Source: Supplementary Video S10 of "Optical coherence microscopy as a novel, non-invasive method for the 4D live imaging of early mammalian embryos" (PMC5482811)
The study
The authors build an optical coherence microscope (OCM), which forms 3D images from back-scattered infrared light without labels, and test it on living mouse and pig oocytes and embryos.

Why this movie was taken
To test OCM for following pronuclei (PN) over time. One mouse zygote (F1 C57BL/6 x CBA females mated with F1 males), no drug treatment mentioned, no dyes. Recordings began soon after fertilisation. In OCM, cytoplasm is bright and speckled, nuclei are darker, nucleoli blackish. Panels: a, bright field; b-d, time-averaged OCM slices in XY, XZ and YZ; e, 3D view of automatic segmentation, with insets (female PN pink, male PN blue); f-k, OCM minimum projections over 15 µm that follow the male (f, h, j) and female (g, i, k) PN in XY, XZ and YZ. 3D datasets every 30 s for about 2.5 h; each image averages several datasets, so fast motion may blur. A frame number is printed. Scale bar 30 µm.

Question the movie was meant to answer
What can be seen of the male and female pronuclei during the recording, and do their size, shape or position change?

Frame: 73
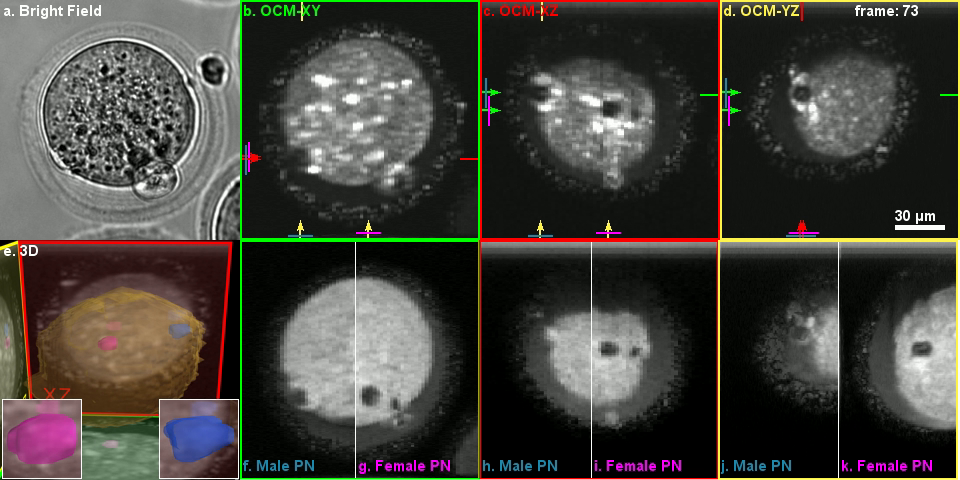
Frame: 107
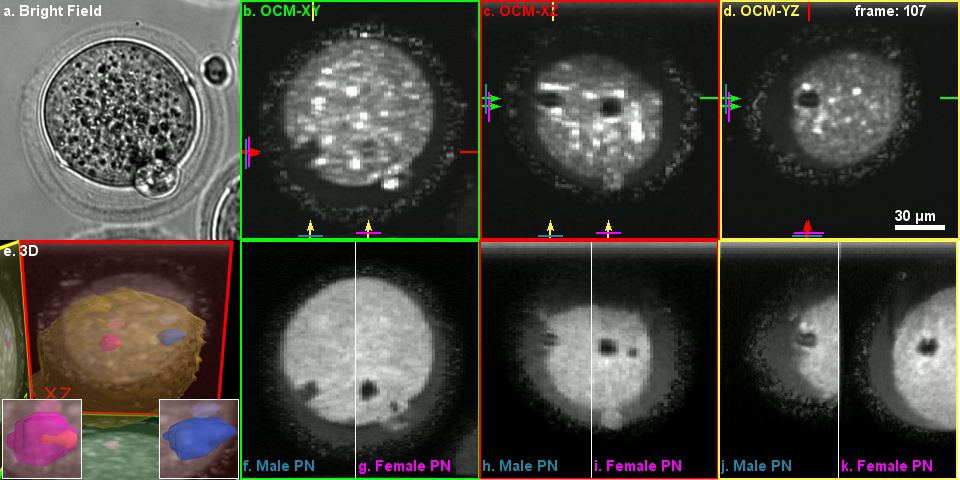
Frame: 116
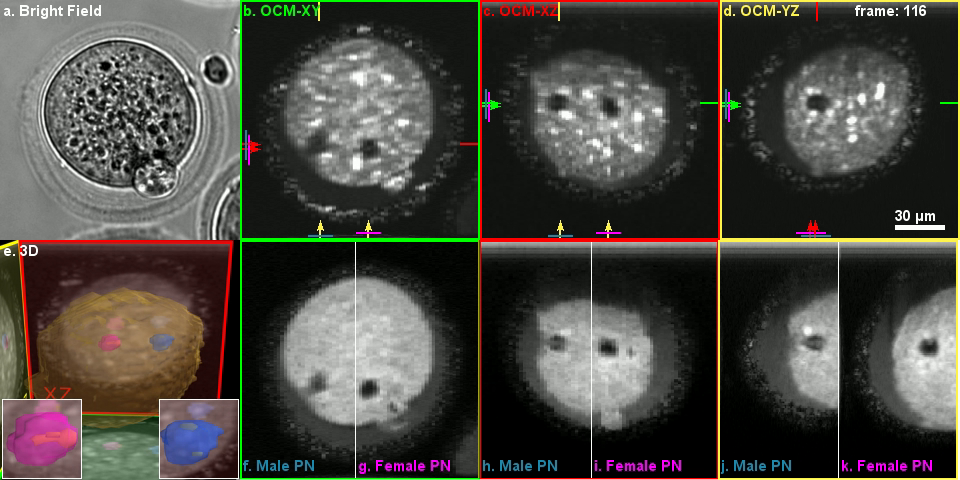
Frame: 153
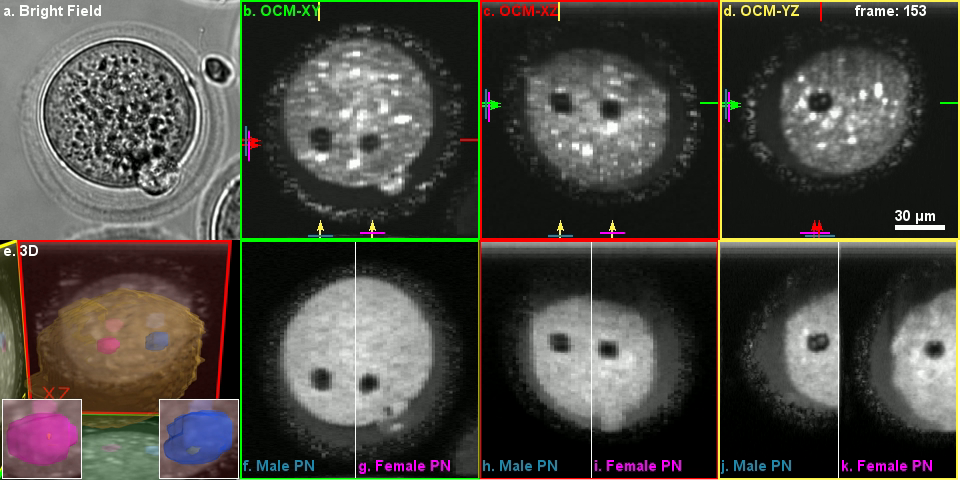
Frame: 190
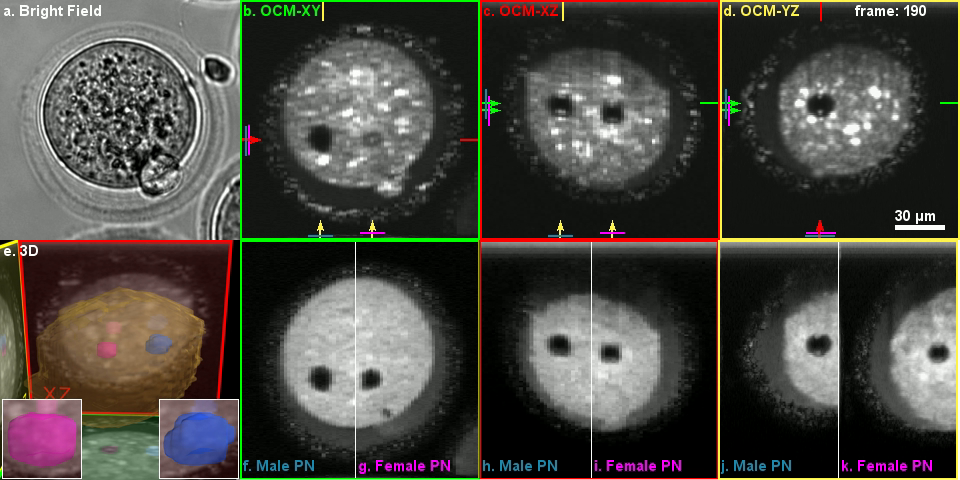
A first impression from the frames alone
Male pronucleus may be perforated or ring-like for about 25-30 min after detachment, then seal. Seen: from about frame 116 to 149 the male is a closed dark rim around a paler centre. By 153-166 the pale part is two spots in a figure-of-eight, and by 174 the centre is dark. The segmented surface has a gap in parts of the same period. Logic: a minimum projection keeps the darkest value along its depth, so a pale body enclosed by dark nucleoplasm should be hidden. For the pale centre to survive, it should run through most of the nucleus along X, as a channel or deep pit would. Inference: the envelope may have assembled around sperm chromatin as a ring or multi-lobed sheet enclosing cytoplasm, with the openings closing one after another. A ring of telophase chromosomes around a spindle could explain a female ring, but the sperm nucleus has no such spindle. Caveats: blur, multiple scattering, or averaging before projection could also leave a pale centre, and condensed chromatin spanning the nucleus remains possible.

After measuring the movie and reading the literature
Pale core in sperm nucleus: no through-hole
In one living fertilised mouse egg the young sperm-derived nucleus shows a pale core in a dark rim that fades over tens of minutes; slices in other directions show that the core does not run right through, although it reaches one edge, and it is more likely ordinary material inside a maturing nucleus than a hole being sealed.

First the limits. This is one male nucleus in one zygote, without DNA, membrane or cytoplasm markers, and the raw X slices are not available. What the pale material is, and whether any opening exists, is untested.

Seen: as the sperm nucleus becomes a pronucleus it shows a pale core in a dark rim, then pale spots, then near-uniform darkness. This is also in the unprojected YZ slice. The last step takes about 9 frames, close to the averaging window, while the female and the image as a whole are steady. The core is already visible at about frames 73-94, with the male still at the cortex, so it is not a phase after detachment. The apparent gap in the surface is probably a yellow nucleolus mark.

The first reader inferred a nucleus pierced along X or deeply pitted. The XY and XZ slices cross the core, so piercing can be tested. In 19 of 19 frames (124-142), in both slices, the cortical side is dark. A hole right through is therefore not supported.

The other side goes against a simple enclosed body. In 0 of 19 frames is there a dark cap toward the cell centre; the XZ slice is C-shaped, and the core appears in the projection along X but not along Y or Z. A pit would look like this. Three points keep me from adopting it. Caps up to 1-1.5 µm leave little or no dip at this coarse X sampling (simulation). The pale bar stays well below neighbouring cytoplasm. It fades in place rather than being covered: by frames 150-160 core and edge are equally dark, so nothing is seen to seal. Both nuclei show the pale core only along the coarsely sampled axis, which suggests that sampling contributes. My slice-to-projection map is violated in 14 of 19 frames, so I rely on the direct profiles.

The female has a weaker pale core at frames 53-67, along X only. In S12, 1 of 2 nuclei shows the later patches and darkening, without a clean ring; S14 shows no clean ring. The sequence is thus not clearly male-specific, but repeats are few.

The source paper prints these stages in Fig. 5a as formation of nucleoli, and explains top/bottom bright spots as specular reflection. The nearest independent work, PMC6101414, shows small nucleolus precursor bodies fusing in mouse pronuclei. I infer off-centre nuclear material among forming nucleoli (about 0.55), with a transient pit at 0.22, an optical or sampling origin at 0.20 and a through-hole at 0.03. What is new is small: the timing and the one-sided shape in one nucleus.

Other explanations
(a) One-sided pit or invagination open to the cell centre (0.22). For: C-shaped XZ slice, no +X cap in 19 of 19 frames, core visible only in the projection along X. Against: the bar is not as bright as cytoplasm; it fades in place rather than being covered; a thin cap cannot be resolved with X sampled by 70 B-scans. (b) Through-hole, ring or perforation (0.03). Against: dark cortical side 19 of 19 frames, two slices. (c) Optical or sampling origin (0.20): the display scaling is steep, and both nuclei show a pale core only along X, the coarse axis, which suggests that coarse X sampling helps it survive. It is not the whole story, because the fine-sampled YZ slice shows the core. Specular reflection probably explains the top/bottom spots after frame 174, but not a broad core or spots side by side in Y. A uniformly dark simulated body gives no pale centre. (d) Motion blur from averaging: unlikely, as the ring lasts tens of minutes while the tracked centre moves only about 1-4 px over frames 120-170.

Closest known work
PMC5482811 (source, opened): same cell and images, read as nucleolus formation. PMC6101414 (nearest independent paper, opened at passages): in mouse pronuclei a few small nucleolus precursor bodies form and fuse into one, seen live with EGFP-NPM2; it is labelled, and the passages read report no pale core. PMC7864974 (opened at passages): the male pronucleus forms in the fertilisation cone and moves in fast for about 30 min; same stage, and the passages read mention no ring or pit. PMC10978378 (abstract only): OCM nuclei counts in later embryos. Left as new: only the timing of the core and its darkening, and the one-sided C shape, in one nucleus. Searches for ring-shaped or invaginated mouse pronuclei found no match.

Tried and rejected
Through-hole along X: rejected, 19 of 19 frames. My own earlier statement that the +X side 'closes' by frame 151: withdrawn, because the core itself fades there. Slice-to-projection map as sole proof: dropped, since it is broken in 14 of 19 frames; the direct X profiles carry the claim. Splice or global jump: rejected. Segmentation gap as evidence: rejected. Early spot choice on the nuclear edge and a missed S12 crop were redone. The same X-profile test on the female could not be done: the slices follow the male at her pale-core stage.

